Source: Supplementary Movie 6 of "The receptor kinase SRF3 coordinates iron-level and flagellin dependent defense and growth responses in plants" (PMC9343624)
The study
The authors work on Arabidopsis thaliana seedling roots and test how a receptor kinase, SRF3, relates to root growth, iron handling and responses to a bacterial peptide when the iron supply or the peptide is changed.

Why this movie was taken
It follows the activity of the promoter of IRT1, the major root iron transporter, in 5-day-old seedlings moved to iron-sufficient medium; companion movies use other media. Left panel: bright field. Middle panel: pIRT1::NLS-3xYPet (green), a nuclear-targeted reporter of IRT1 promoter activity (the main text writes 2xYPet). Right panel: pUBQ10::H2B-mSCARLET (red), a nuclear histone marker driven by a ubiquitous promoter, used as a control. Widefield microscope, 2x objective. The printed clock runs from 0 to 16 hours; images were taken every 20 min, but this file has 17 frames, so probably one per hour. No scale bar.

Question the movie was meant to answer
Is the IRT1 promoter active in roots on iron-sufficient medium over 16 h, and if so, when and where?

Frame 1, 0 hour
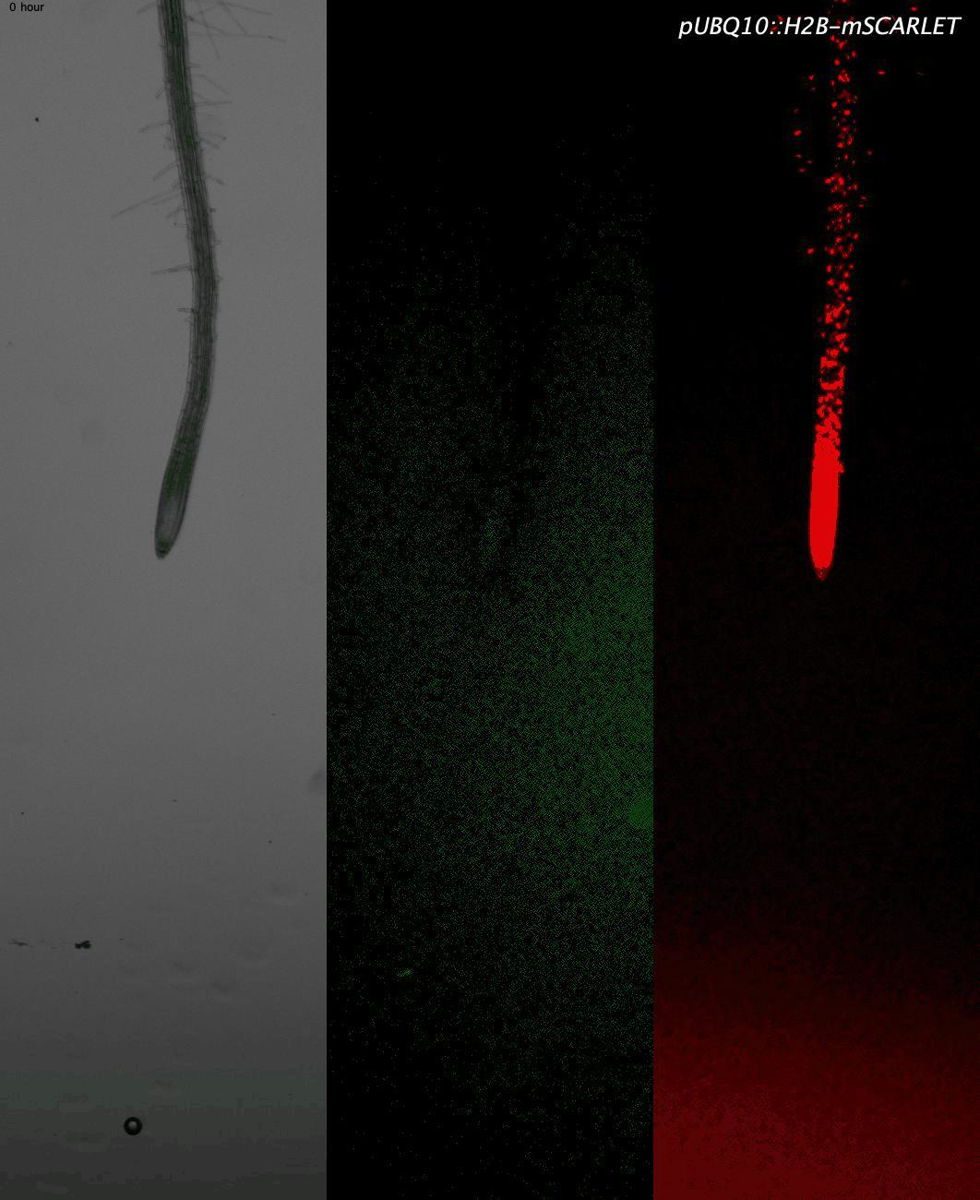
This seedling root builds itself from the tip upward: the meristem divides, its daughter cells elongate, and the epidermis then matures and grows hairs. From other work, iron uptake belongs mainly to that maturing epidermis, where FRO2 reduces ferric iron and IRT1 imports the ferrous ion. Iron shortage switches on IRT1 through FIT and its partner bHLH factors, while adequate iron keeps it low, because IRT1 also carries zinc, manganese and other metals that can become toxic.

The experiment asks whether sufficient iron keeps that promoter quiet for 16 hours. The pIRT1 reporter collects in nuclei, so an active cell should appear as a bright dot; it reports promoter output, not transporter protein or iron uptake.

At the start, the root looks intact, with a tapered tip and hairs only on the older part. H2B-mSCARLET merges into a solid block where small meristem cells pack their nuclei together, then breaks into separate dots where cells have lengthened, so the nuclear control is readily detected. The IRT1 promoter shows no clear nuclear activity: the root is mostly a dim silhouette against medium background, with a trace of signal near the tip too diffuse to assign to nuclei. Weak expression below detection remains possible.

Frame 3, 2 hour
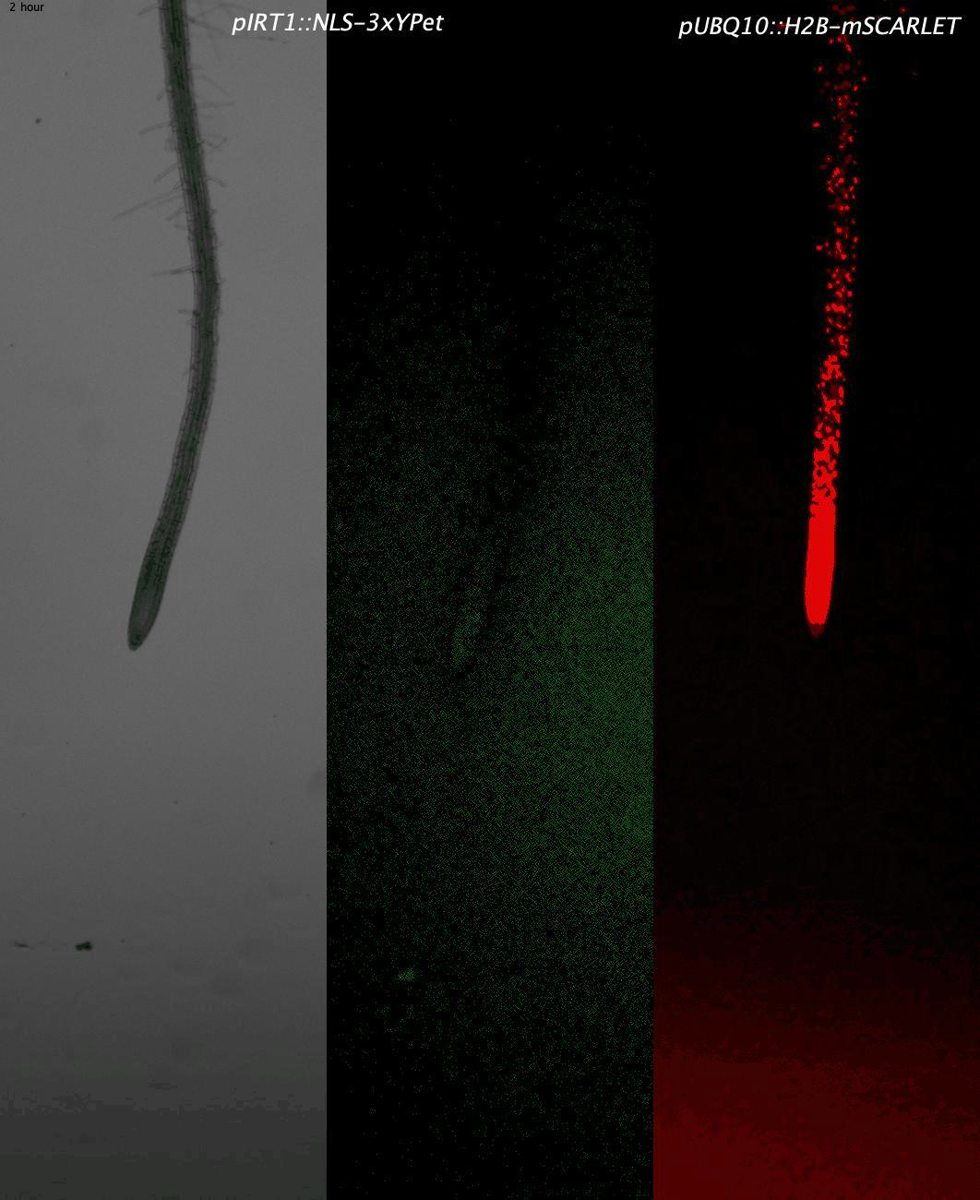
The root keeps growing while its IRT1 promoter stays below clear detection. Over two hours the bright-field tip advances by about three root widths, while the hair-bearing region barely moves, so the new length comes from cells elongating just behind the meristem. Probably turgor pressure stretches their loosened walls and pushes the tip forward. In the H2B-mSCARLET panel, the packed meristem nuclei travel with the tip, and behind them lies a longer stretch of separate nuclei, as expected when cells lengthen and space their nuclei apart.

The faint pIRT1-channel signal moves with the tip and rises and falls with the medium. Tissue autofluorescence is more likely than promoter activation: the low-iron and flg22 companion roots show the same smooth tip glow at clock 0, before any of their reporter nuclei light up.

The H2B panel's root is straighter and advances less, about two root widths, so it is probably a different seedling and I would not match nuclei between panels.

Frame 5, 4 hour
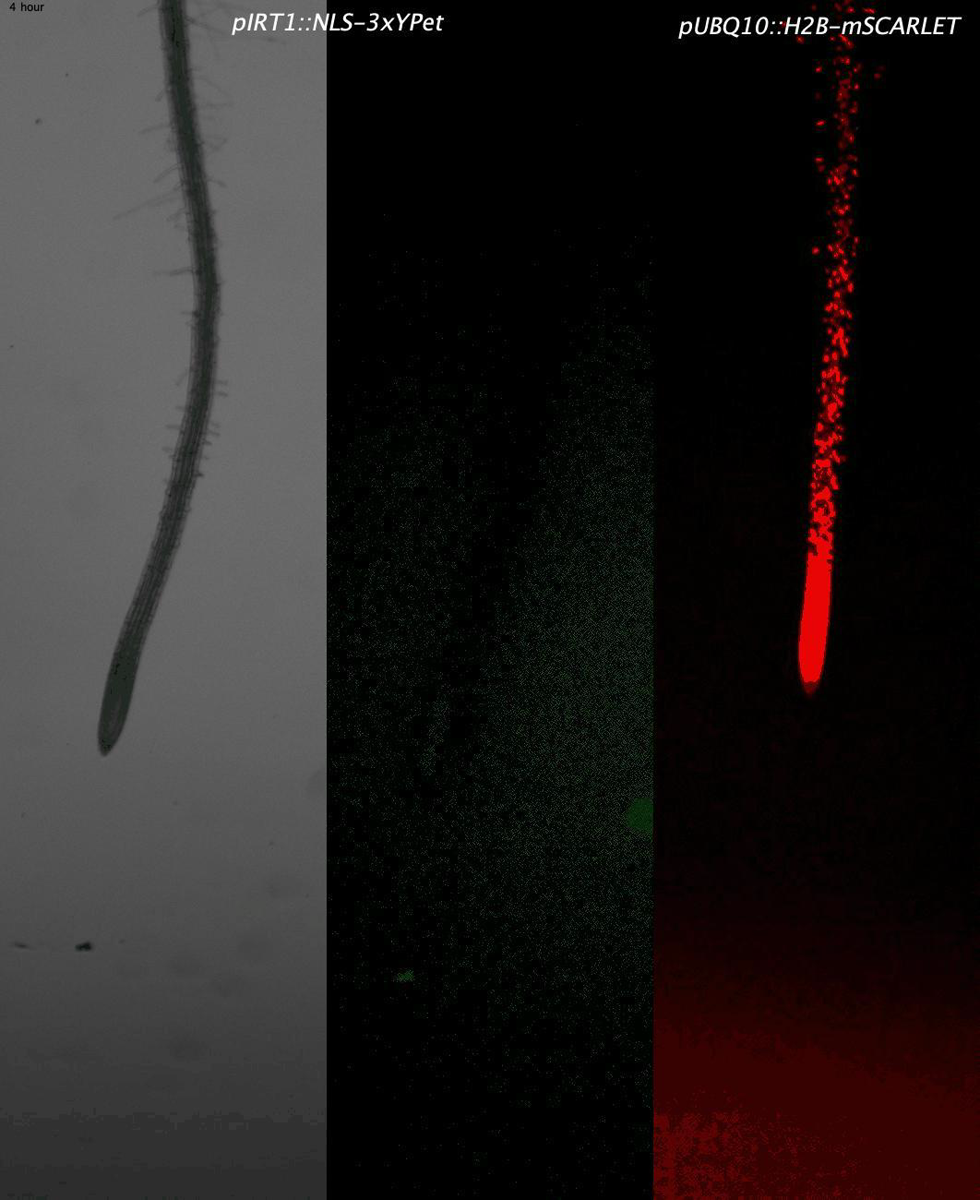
The root keeps elongating and its epidermis matures behind the growing tip, yet the IRT1 promoter remains undetected. The bright-field tip advances another three or so root widths at a steady pace, and short new hairs emerge along flanks that were smooth at 2 hours, the first of them by 3 hours. Hair-forming cells there have probably finished most of their lengthening and now direct growth outward, adding absorbing surface.

The densely packed H2B-mSCARLET nuclei move forward as a block of roughly constant length, while more separated nuclei trail behind. This fits a meristem that replaces about as many cells as it releases into elongation, although individual divisions cannot be resolved.

No pIRT1 reporter nuclei appear in either the older haired epidermis or the new hair zone. The trace near the tip fades along with the background, further weakening a promoter explanation; the brighter patch lies off the root. Four hours is too early to judge a slow response: in the low-iron companion movie only a single nucleus, far up the root among older hairs, is detectable by this time. Sufficient iron probably keeps FIT-dependent transcription low, but this interval alone does not show it.

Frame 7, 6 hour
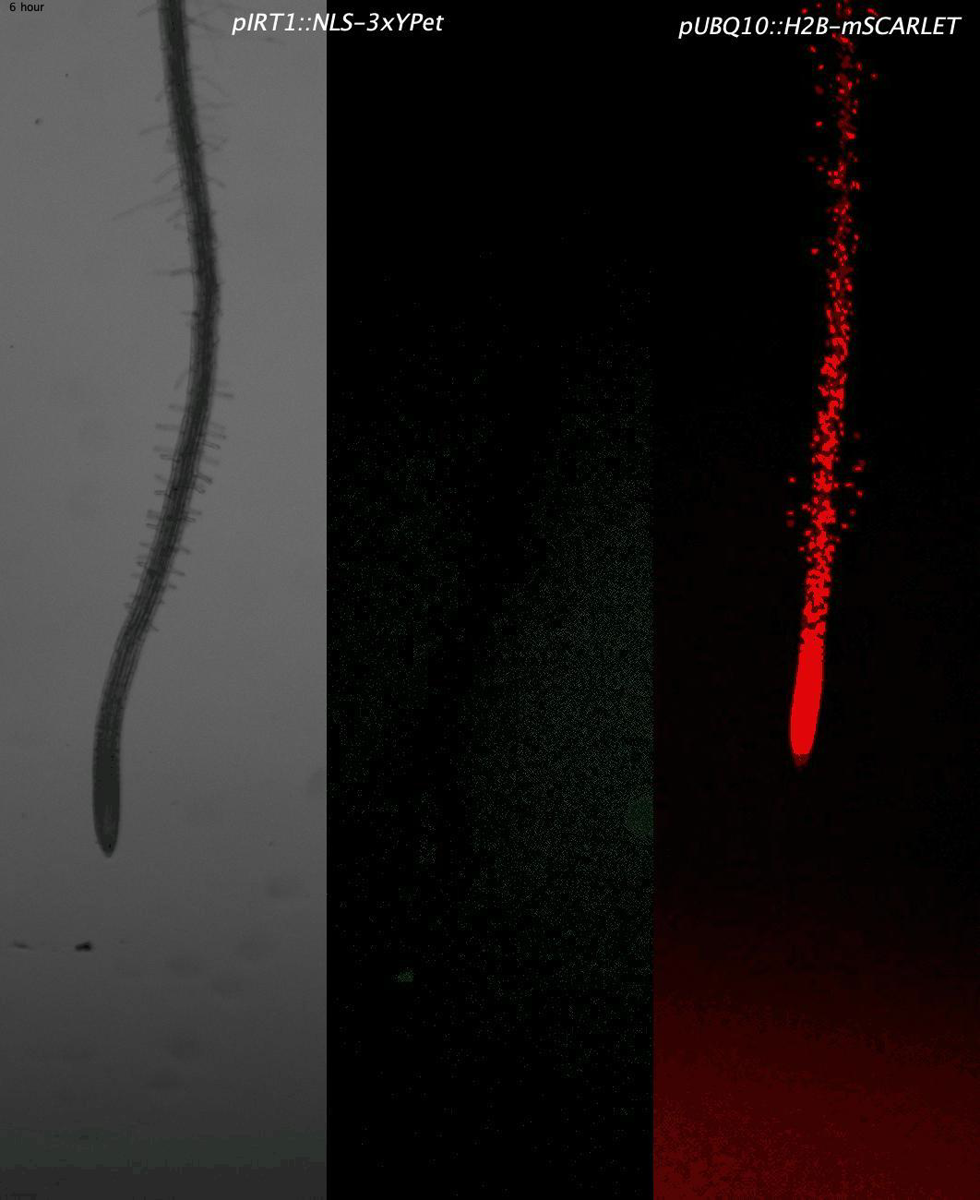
Epidermal hair cells are now sending their nuclei out into growing hairs. In the H2B-mSCARLET root, a few labelled nuclei edge past the flank at 5 hours, well behind the packed meristem. By 6 hours about twice as many stand clear of the root on both sides, the farthest a little over half a root width beyond the flank. In other work, an actin-dependent process moves the nucleus into the Arabidopsis hair and keeps it at a set distance behind the growing tip (PMC13596882, PMC11178823); that probably applies here, though the hair outlines are not visible in this channel. In bright field, hairs lengthen and new ones emerge closer to the tip, so maturation follows the advancing meristem.

The bright-field root keeps its pace, gaining about three root widths, and its tip turns to point more directly down the image, probably through gravity-guided unequal elongation.

The pIRT1 reporter still shows no nuclei, even in the haired zone, where the root remains a dark silhouette. Hair differentiation is therefore proceeding without detectable IRT1 promoter activation.

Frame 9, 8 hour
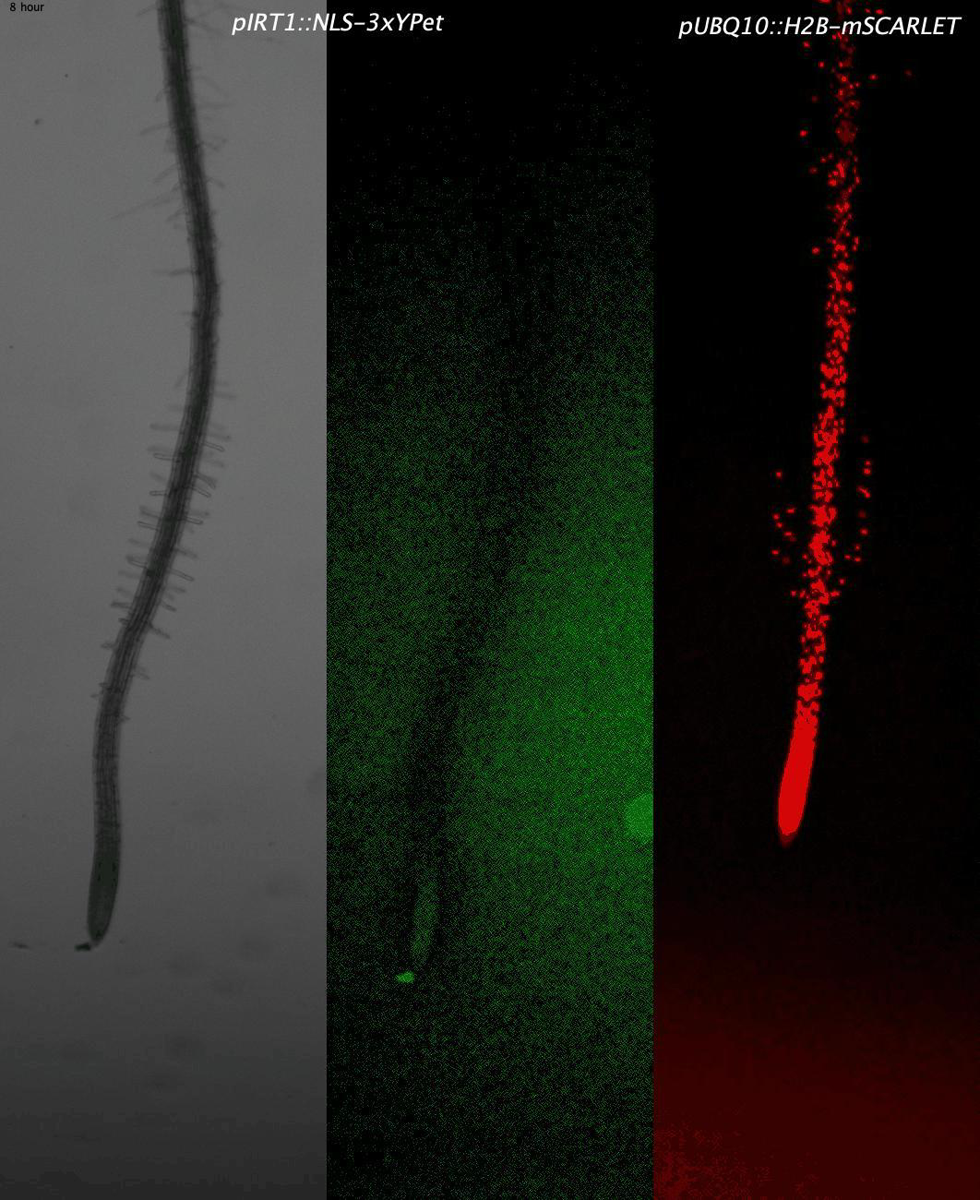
The root's hair cells are now arranged by age: H2B-mSCARLET nuclei that had already left the flank travel farther out, the farthest to about one root width beyond it, while others begin to emerge closer to the meristem. This fits nuclei following lengthening hairs, as bright-field hairs also grow and new ones appear nearer the tip. The bright-field tip keeps its pace, gaining about three root widths.

The IRT1 promoter still shows no nuclear activity in old or newly haired epidermis, whereas the low-iron companion root has several bright reporter nuclei by this time, among its older hairs. The channel brightens abruptly between 7 and 8 hours, but medium and debris brighten too and the root stays darker than its surroundings, so exposure or display scaling is a likelier cause than transcription.

Only the meristem shows a faint, smooth glow, probably autofluorescence of small, densely packed cells. Its texture alone cannot exclude weak promoter activity, because H2B nuclei also merge there, but its reappearance with the background argues against induction.

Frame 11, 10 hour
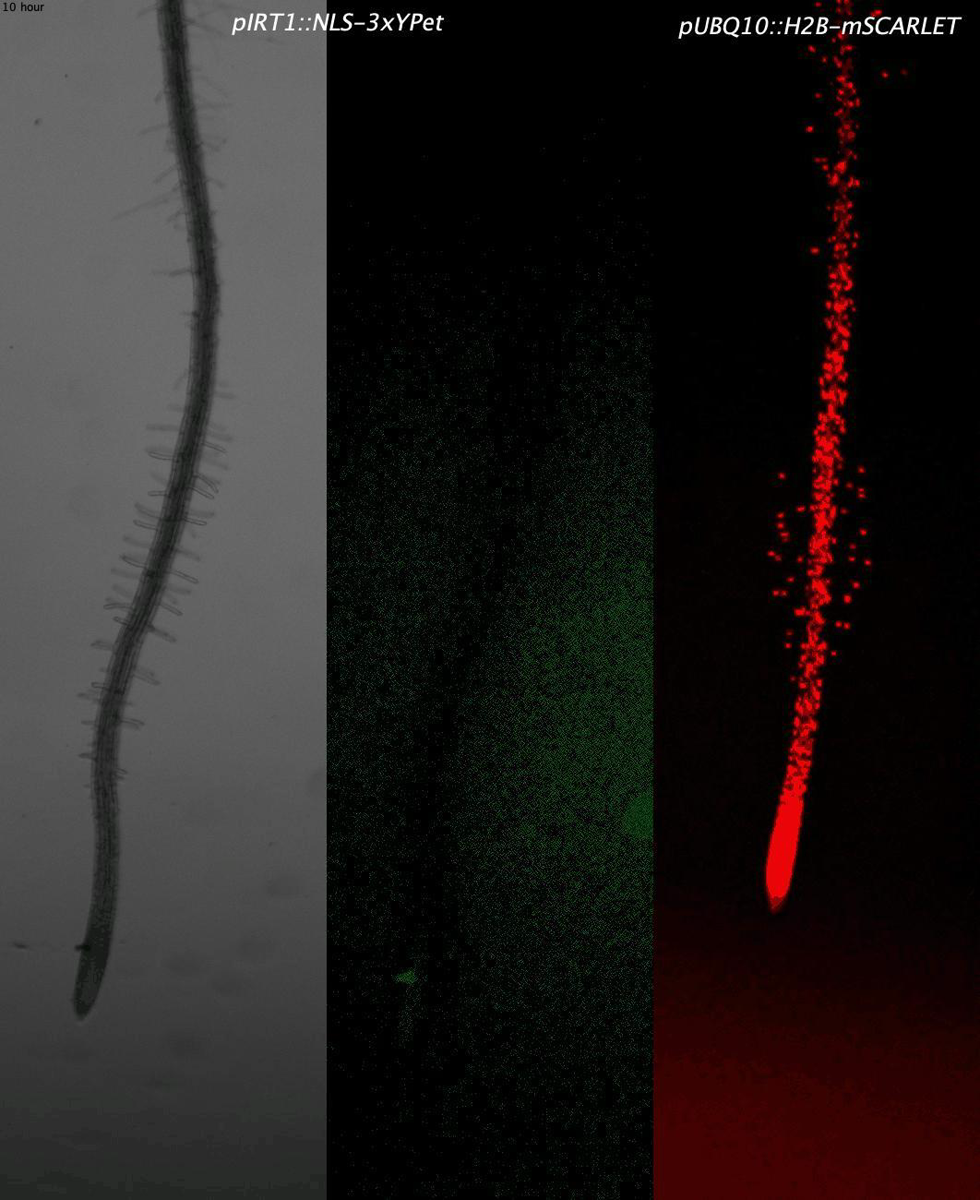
The bright-field root still extends into fresh medium, but its elongation has begun to slow. Its tip gains a little over two root widths, against about three in each earlier two-hour interval, and the drop starts in the hour after the tip reaches a fixed speck at 8 hours; whether contact matters cannot be told. The H2B-mSCARLET root gains about the same distance, slightly less than in the previous interval. Epidermal maturation continues, with newly lengthened cells becoming hair cells.

In the H2B hair zone, new nuclei step off the flank closer to the meristem and move outward, while the oldest ones of this zone stop gaining distance and a few already lie slightly nearer the root. Their hairs have probably slowed; in other work, the nucleus stops tracking the tip once hair growth ends.

The IRT1 promoter still lights up no nuclei, including in the epidermis that grew hairs several hours ago. The faint meristem glow falls between 9 and 10 hours together with the medium and the speck, which supports an exposure or display change rather than loss of transcription. The reporter root's own continued growth shows that its cells are alive, so continued repression by adequate iron remains likely.

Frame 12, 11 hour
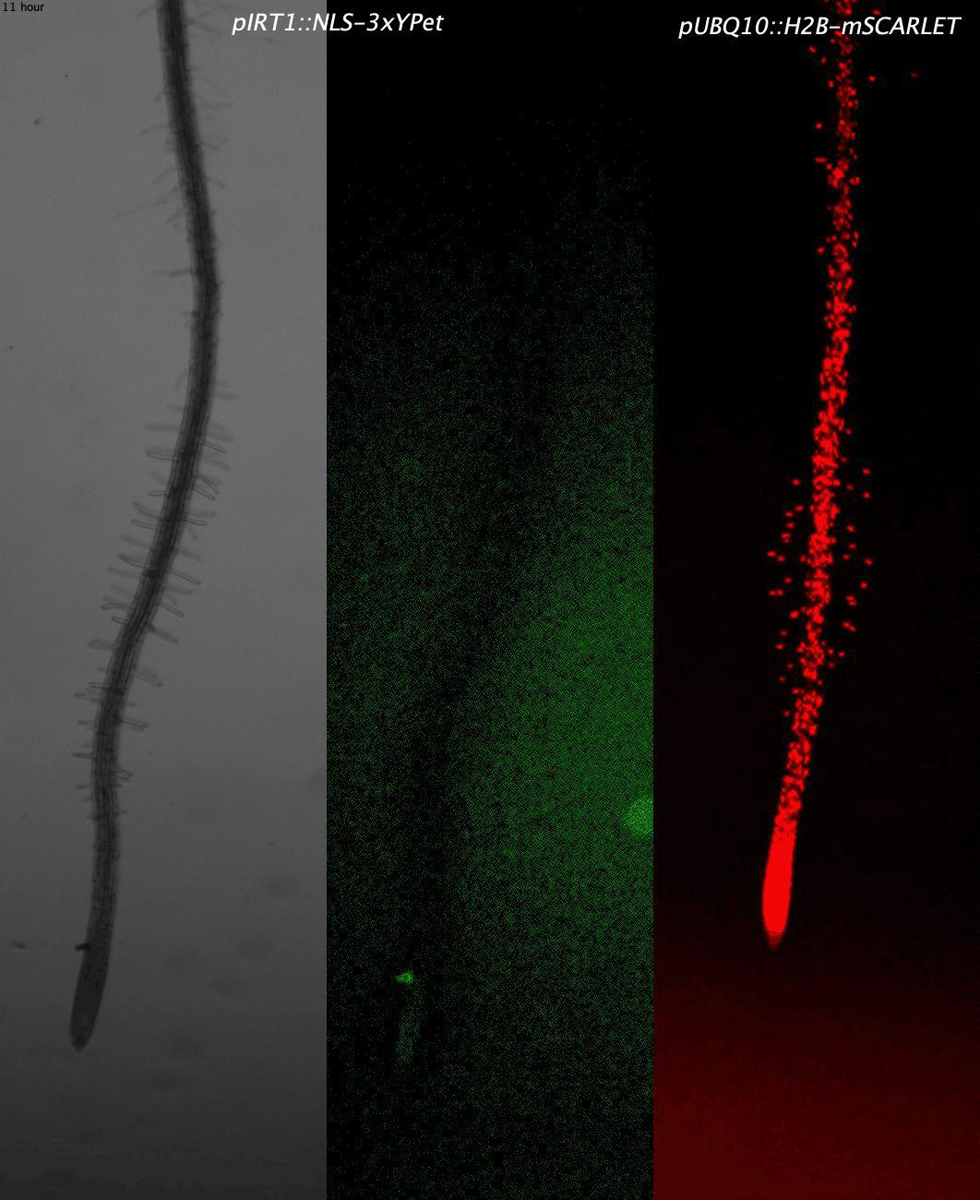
The root keeps extending while its hair cells pass from nuclear outward movement into a later phase. In the H2B-mSCARLET root, nuclei newly leave the flank closer to the meristem and others there move farther out. Slightly older nuclei hold position, but several of the oldest in this group, on one side, shift back toward the root. In other work, the nucleus stays near the tip of a growing hair and leaves that position once growth stops, so these hairs have probably finished elongating. That strengthens the earlier idea of slowing, though one hour and a few nuclei are limited evidence.

The bright-field tip gains about one root width in this hour, holding the reduced pace of the last two hours rather than the faster early one. The H2B root gains slightly more.

The IRT1 promoter still produces no bright nuclei in the haired epidermis, which stays darker than the medium; the low-iron companion root shows about thirty by this hour. The meristem glow reappears, but medium and debris brighten with it, so induction there is unlikely, though weak expression remains possible.

